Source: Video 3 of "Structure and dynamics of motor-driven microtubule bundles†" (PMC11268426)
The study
The authors mix purified, GMPcPP-stabilised bovine brain microtubules with Xenopus kinesin-14 (XCTK2) and ATP in flow chambers, with no cells present. Kinesin-14 crosslinks microtubules and moves them relative to each other. They vary the amount of a depletant, 35 kDa polyethylene glycol (PEG), which induces an effective attraction between microtubules, and compare bundle motion and structure.

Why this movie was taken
It is a series of photobleaching experiments, played one after another, on bundles of different sizes at PEG concentrations from 0% to 1% (printed in the frames). Grey: all bundled microtubules (Alexa 647 on 3% of tubulin). A 633 nm laser scanned for 5 s bleaches two thin stripes, about 15 µm apart, across the bundle, which appear dark. Yellow: sparse tracer microtubules (Alexa 488, about 1 in 10 000), which are not bleached. Confocal imaging. A clock in seconds and a 10 µm scale bar are printed; the last frame, at 1% PEG, reads 345 s. The frame interval is not stated.

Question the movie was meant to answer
How do the bleached stripes change in shape and position over time, and does this depend on PEG concentration?

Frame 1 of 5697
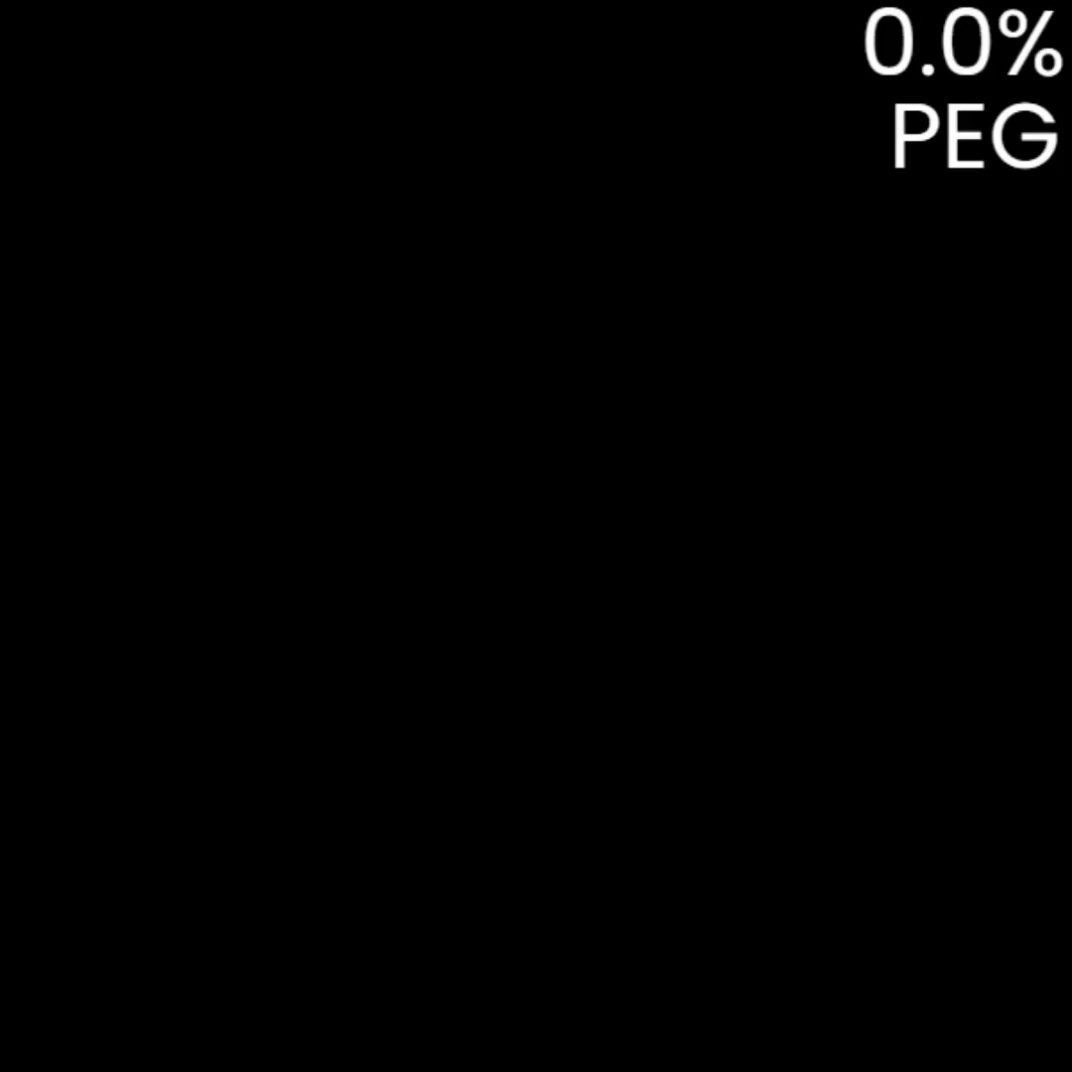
The system is a minimal active material with no cells: stabilised microtubules, the kinesin-14 motor XCTK2 and ATP. XCTK2 has a pair of minus-end-directed motor heads at one end and a tail at the other that binds microtubules without ATP-driven stepping, so one molecule can hold one filament while walking along its neighbour. From other work, this slides antiparallel microtubules past each other, whereas parallel neighbours tend to be crosslinked with little net sliding. GMPcPP prevents growth and shrinkage, so filament turnover should contribute little to any movement. PEG adds an attraction by depletion, pressing microtubules together, which could help motors bridge them but could also raise friction.

The bleached stripes will mark filaments by where they started. A stripe that splits or broadens would mean that microtubules are moving through one another in opposite directions; a tilted or bent stripe would mean shear across the bundle; a change in the spacing between stripes would mean stretching or contraction; and a shared shift would mean whole-bundle drift. The unbleached tracers report individual filaments.

This opening frame is only the label for 0.0% PEG, where crosslinking should depend on the motor without added depletion. No bundle, tracer or stripe is visible, so its state cannot yet be judged.

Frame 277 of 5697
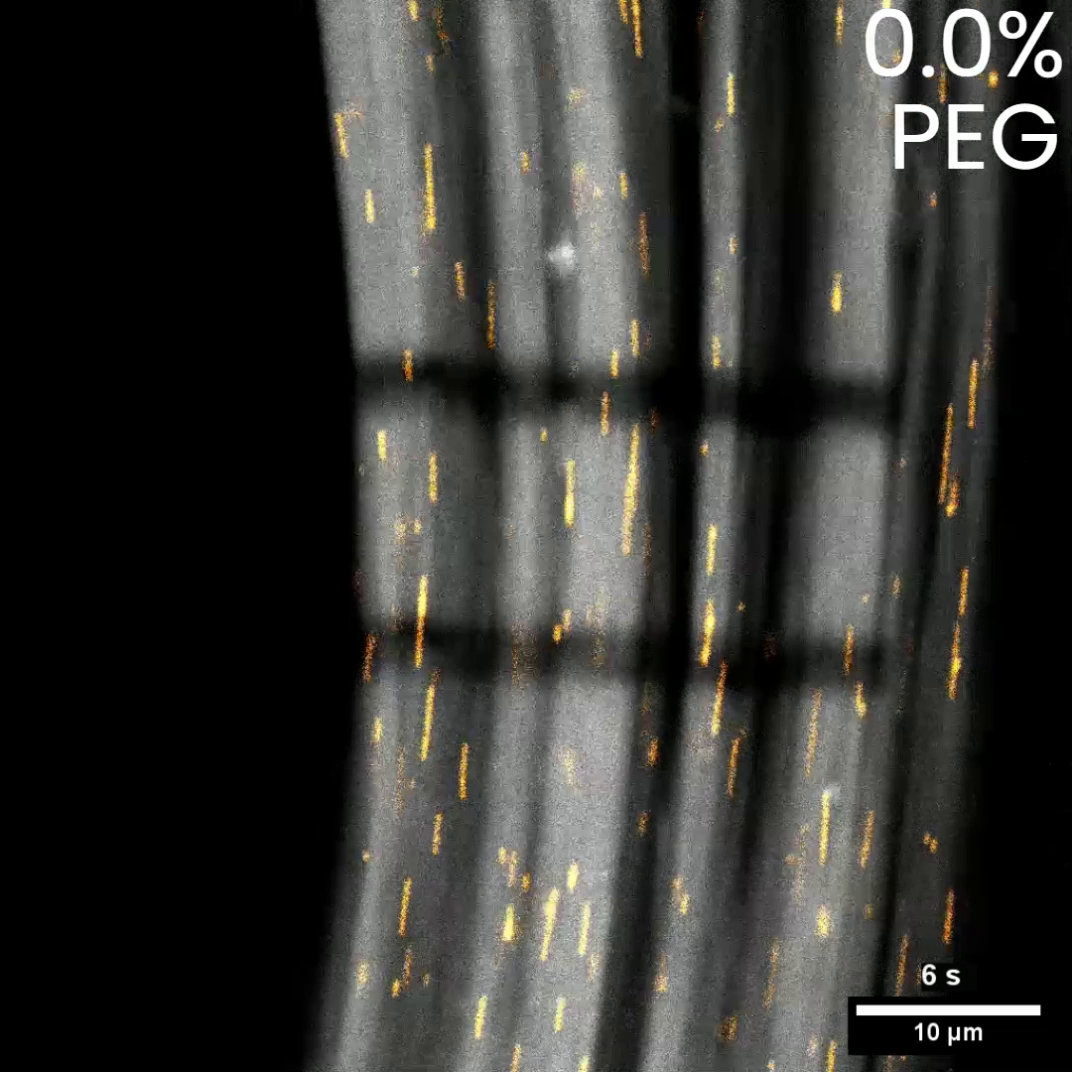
Without PEG, the bundles are already actively interpenetrating: XCTK2 alone crosslinks microtubules and slides two opposed populations through one another. In the first, broad bundle, each bleached stripe had become a pair of fainter lines about 3.3 µm apart by 47 s, 6 µm by 110 s and 7.5 µm by 139 s, so relative sliding is roughly 50–65 nm/s. Each line is only partly dark because microtubules of the other population fill in behind it. The lines stay fairly straight across the bundle, so sliding is similar at the edge and in the interior, and antiparallel neighbours are probably mixed throughout. One population's lines advance about 7 µm by 139 s while their partners hardly move. Corresponding lines also drift apart, from about 14 to 15 µm, so the bundle stretches slightly as it slides. By 187 s the lines have almost vanished, which suggests a spread of filament speeds, though overlap of neighbouring lines may add to this.

A much thinner bundle behaves similarly: its sharp stripes at 3 s are faint by 66 s, the lower one doubled with lines about 4.5 µm apart, the upper one with a much weaker partner. The third bundle, of several loosely joined strands, is only 6 s in, with stripes still single and about 14 µm apart.

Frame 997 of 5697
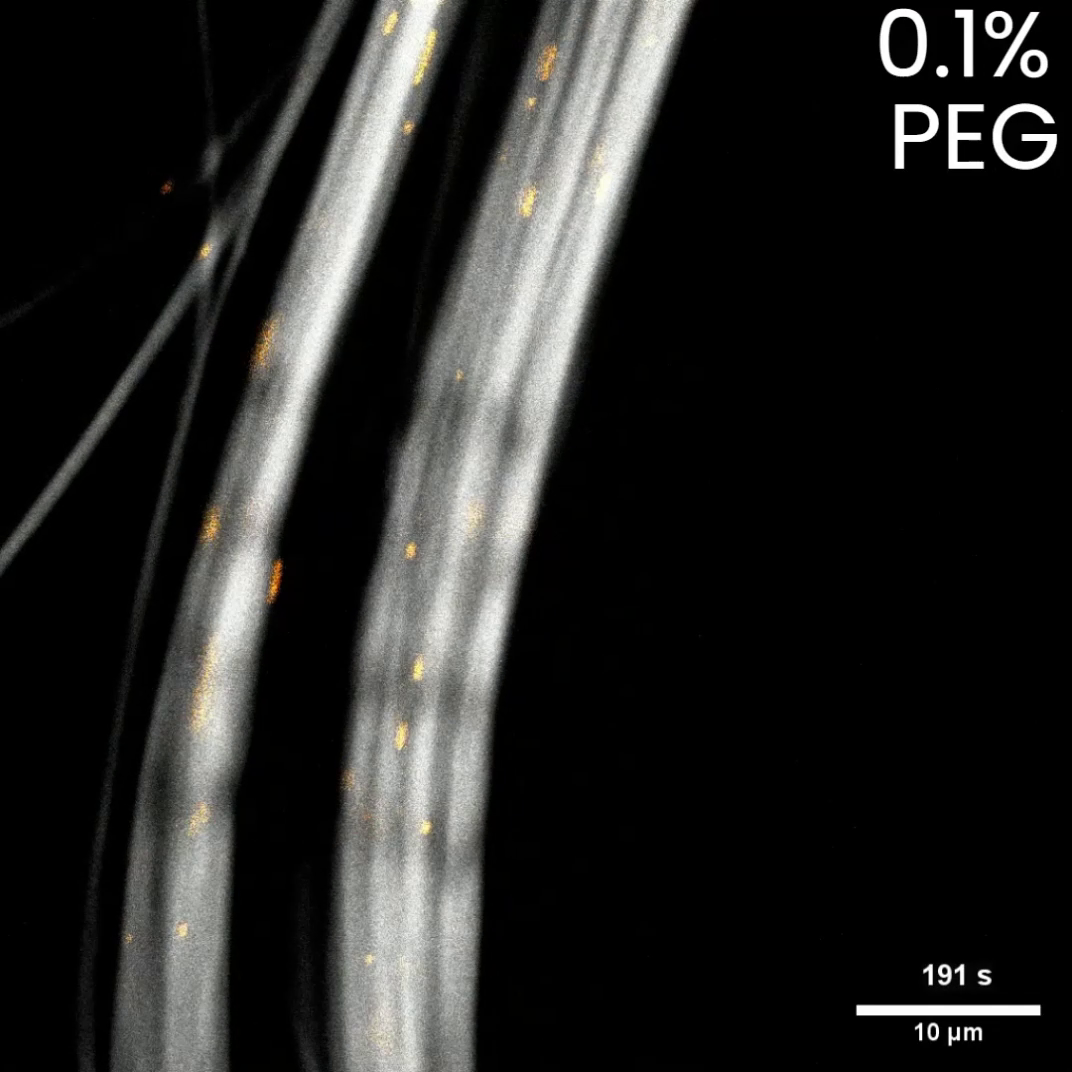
Adding 0.1% PEG does not stop antiparallel sliding: two microtubule populations still pass through one another, so this weak depletion attraction leaves the motors able to move the filaments they crosslink. In the wider bundle, each stripe is a close pair about 2 µm apart at 46 s, 4.6 µm at 107 s and roughly 8 µm at 191 s, or about 40 nm/s. That is somewhat slower than in further PEG-free bundles, where pairs are about 3.3 µm apart at 54 s and, in a multi-strand assembly drifting along its axis, about 8 µm at 146 s. PEG may add friction, but bundle-to-bundle variation could also explain the difference.

The lines remain visible at 191 s, though patchy, so filaments within each population keep fairly similar speeds. The narrower neighbour splits less evenly, with darker lines on one side, probably because one polarity outnumbers the other there. A thin PEG-free bundle is also lopsided: each stripe keeps one dark line that moves off, trailing a weak grey zone. Both bundles at 0.1% also bow in the same direction, which is collective bending or drift rather than sliding. The thin PEG-free bundle largely disappears by 180–190 s; leaving the focal plane is more likely than disassembly, given GMPcPP.

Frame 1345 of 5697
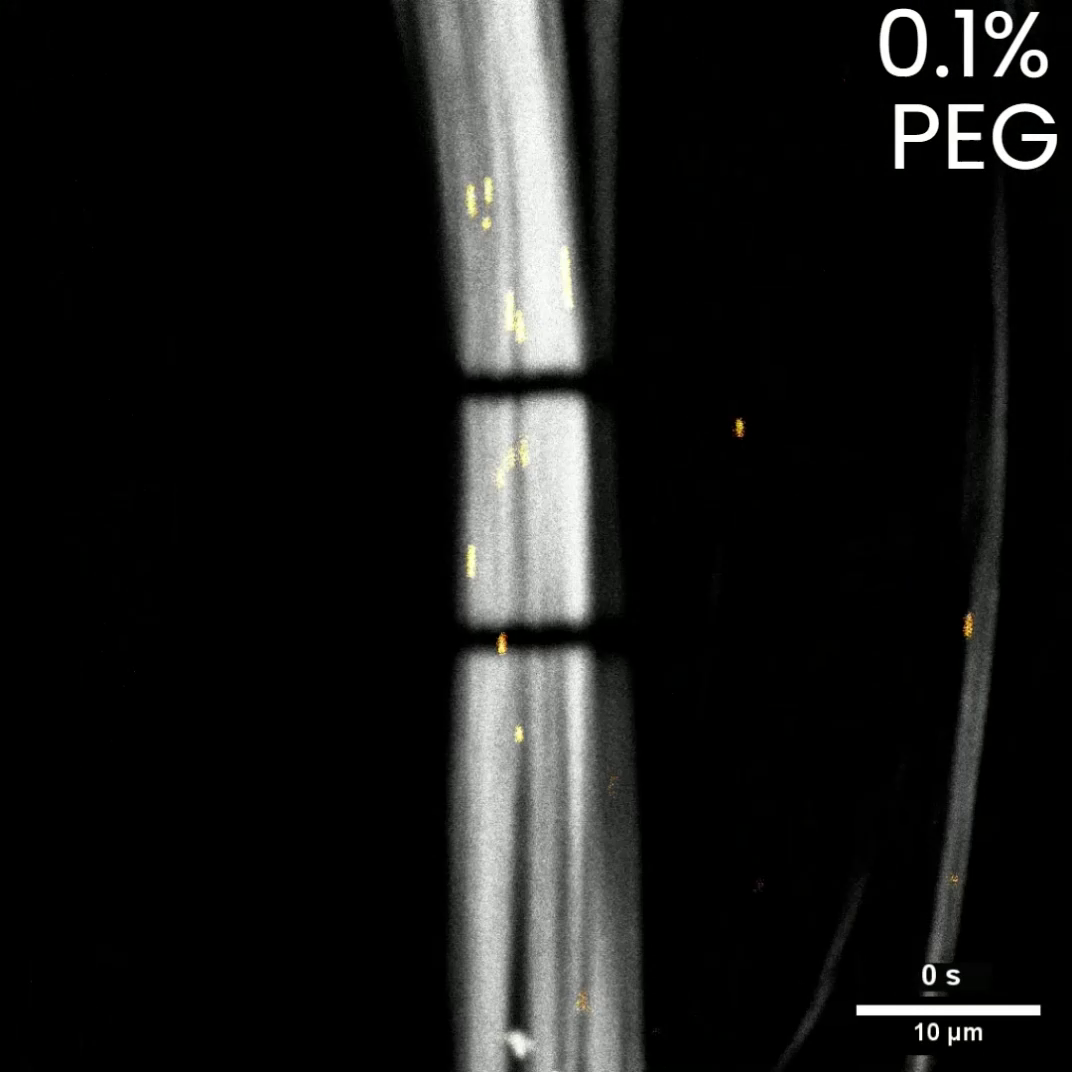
Antiparallel sliding continues at 0.1% PEG and extends across a much wider, many-stranded bundle. Its stripe pairs open from about 2.6 µm at 66 s to about 8 µm at 211 s, a nearly steady 35–40 nm/s and close to the previous bundle's rate, so a larger cross-section does not obviously slow XCTK2. The motion is lopsided in the chamber: one line of each pair hardly moves while the other advances, and neighbouring tracers likewise either stay nearly put or travel several micrometres. Sliding fixes only relative velocity, so drift or attachment elsewhere could hold one population still.

The strands also differ in which line is darker, probably because the majority polarity changes from strand to strand, with antiparallel partners still mixed in many of them. In the earlier bundle, the lines blur almost completely by 324 s while the bundle itself persists, consistent with slowly accumulating speed differences. A new bundle at 0 s has sharp, single stripes, about 14 µm apart, before detectable sliding.

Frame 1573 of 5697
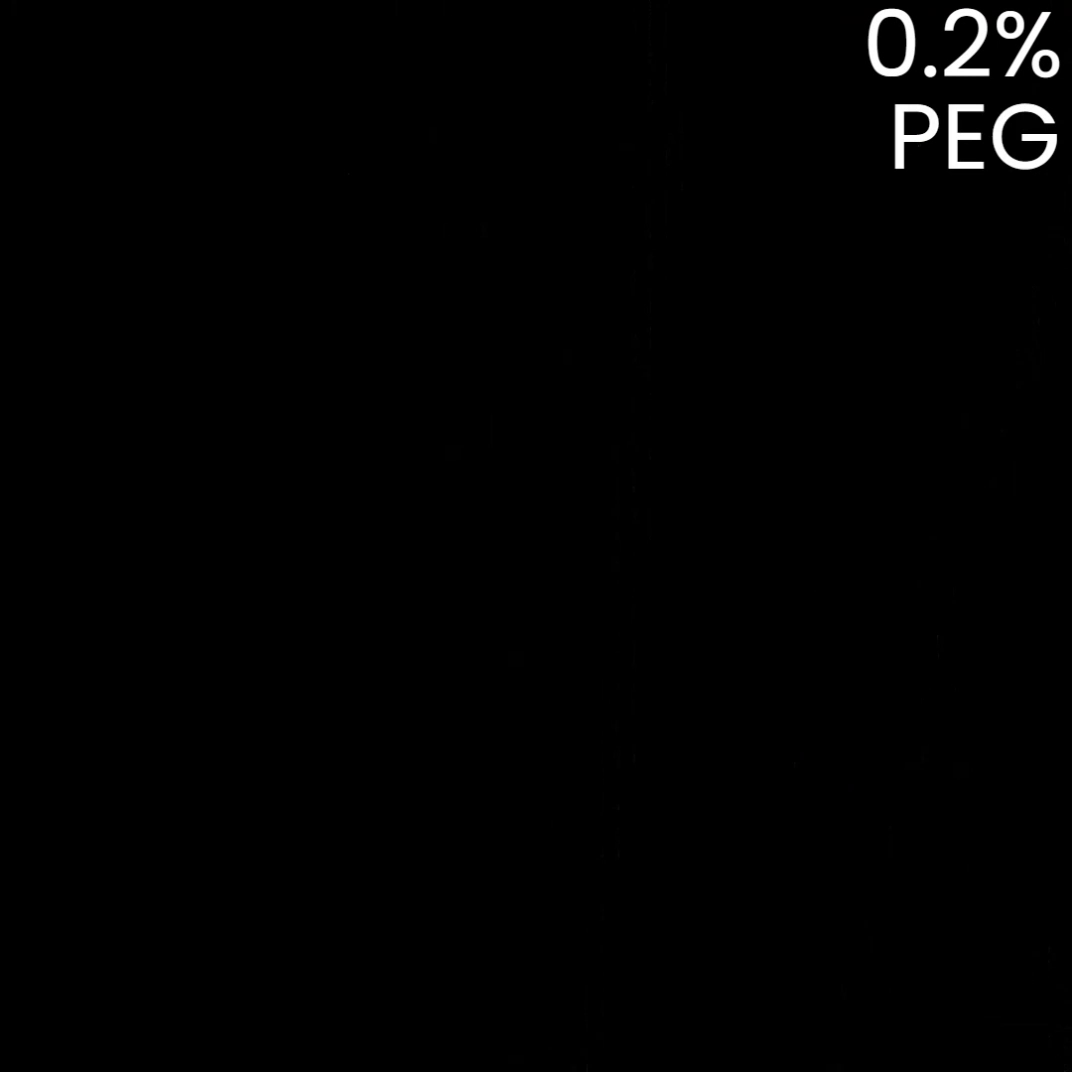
In the last 0.1% PEG bundle, XCTK2 slides opposed microtubules through each other while the whole assembly drifts. Each sharp stripe becomes a pair about 2 µm apart by 46 s, 4 µm by 95 s and roughly 8 µm by 191 s, a nearly steady 40 nm/s that matches the other bundles at this concentration. Both lines of each pair, and a bright aggregate on the bundle, shift the same way along the axis, and the bundle also moves sideways and straightens, so drift adds to the sliding.

The advancing lines of the two pairs stay equally sharp but separate from about 13.7 to 15 µm by 229 s, so that population travels together while stretching by nearly a tenth, as expected if opposed sliding also lengthens the bundle. Two tracers in the interior start ahead of one advancing line and end behind it, consistent with single filaments passing through. On one side the advancing line is much darker, probably because that polarity dominates there. Both lines are faint by 229 s.

The 0.2% PEG label has appeared, with no bundle yet visible.

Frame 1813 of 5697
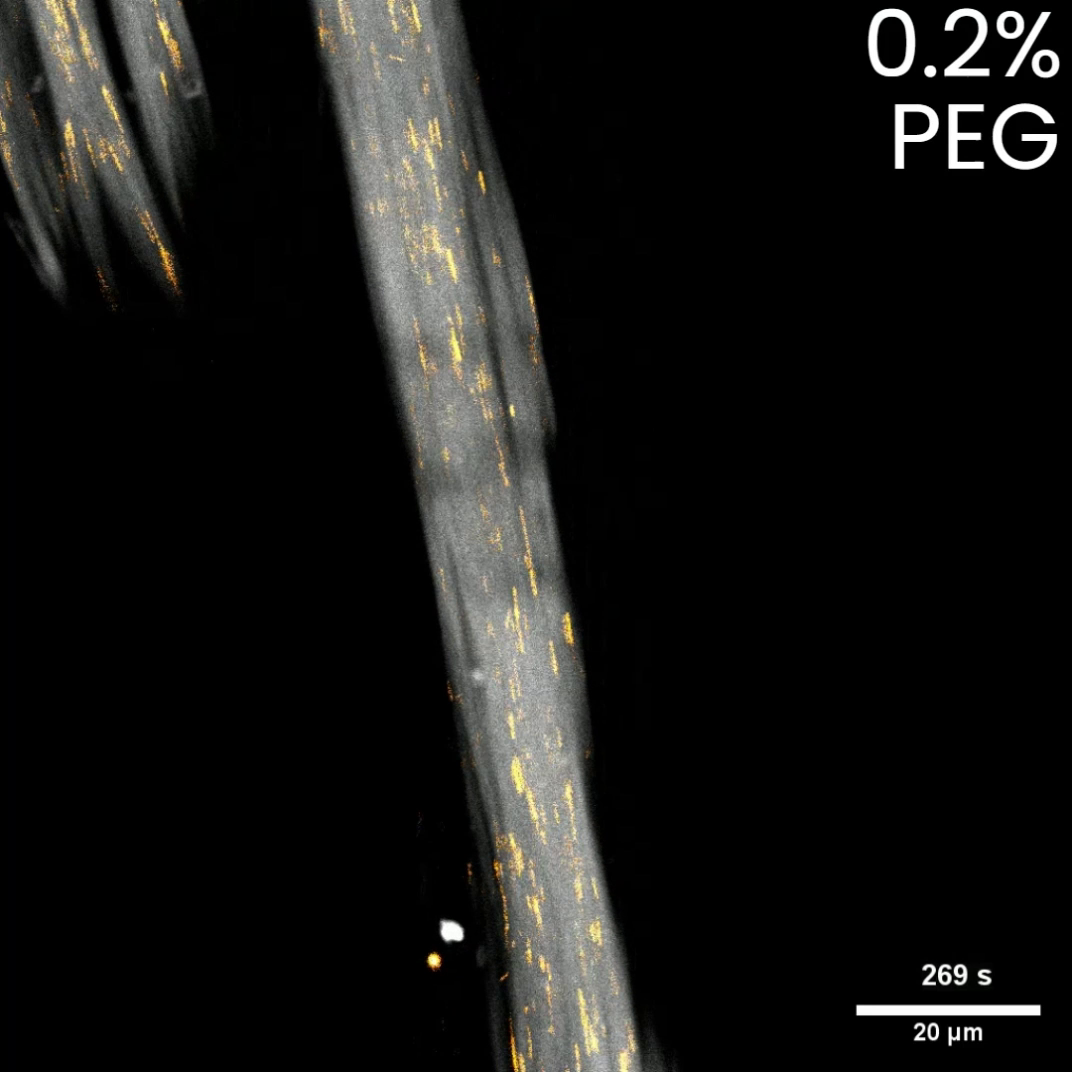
At 0.2% PEG, XCTK2 still slides the two opposed microtubule populations through one another, at much the same rate as at 0.1%. Using this clip's 20 µm bar, stripes that are single and about 14 µm apart at 29 s broaden into pairs roughly 3 µm apart by 75 s, 5 µm by 124 s and 7 µm by 174 s, or about 40 nm/s. Doubling this weak attraction therefore gives no obvious extra slowing.

Corresponding lines of the two pairs stay about 14 µm apart, so each population translates with little net stretching. The lines further down the bundle are darker in the strand along one edge, while their partners show better on the opposite side, so local polarity balance probably varies across the bundle. The whole bundle also tilts and bows as it drifts, which is separate from sliding. By 269 s the lines are faint, consistent with a spread of filament speeds, although the bundle itself remains cohesive.

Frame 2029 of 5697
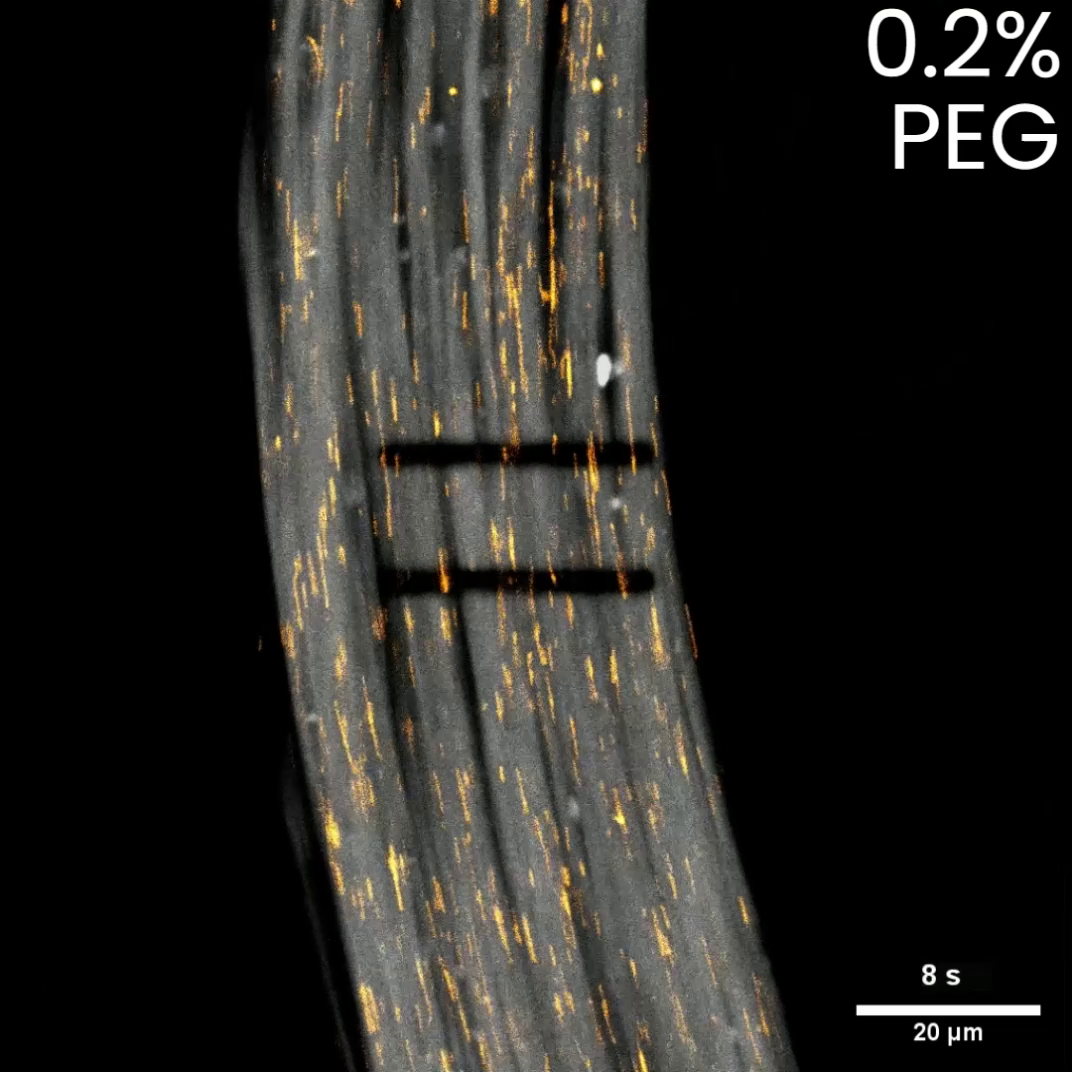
At 0.2% PEG, XCTK2 also drives sliding in a second bundle, and here the two microtubule populations move almost symmetrically. Each stripe is a pair about 2 µm apart at 46 s, 4 µm at 81 s and 5.5–6 µm at 130 s, again 40–45 nm/s. One line moves toward the frayed end and the other away from it by similar amounts, while a large bright aggregate on the bundle shifts by less than 1 µm. Opposite polarities are therefore probably nearly balanced in number, or in drag, so little net motion results. The strand along one edge is an exception: its line moving toward the frayed end stays darker, suggesting local excess of that polarity. By 176–214 s the lines have blurred into the bundle, consistent with spreading filament speeds.

A third, much wider bundle of many strands is now 8 s into its run. Its stripes are sharp, single and about 14 µm apart, crossing only part of its width, so sliding is not yet measurable.

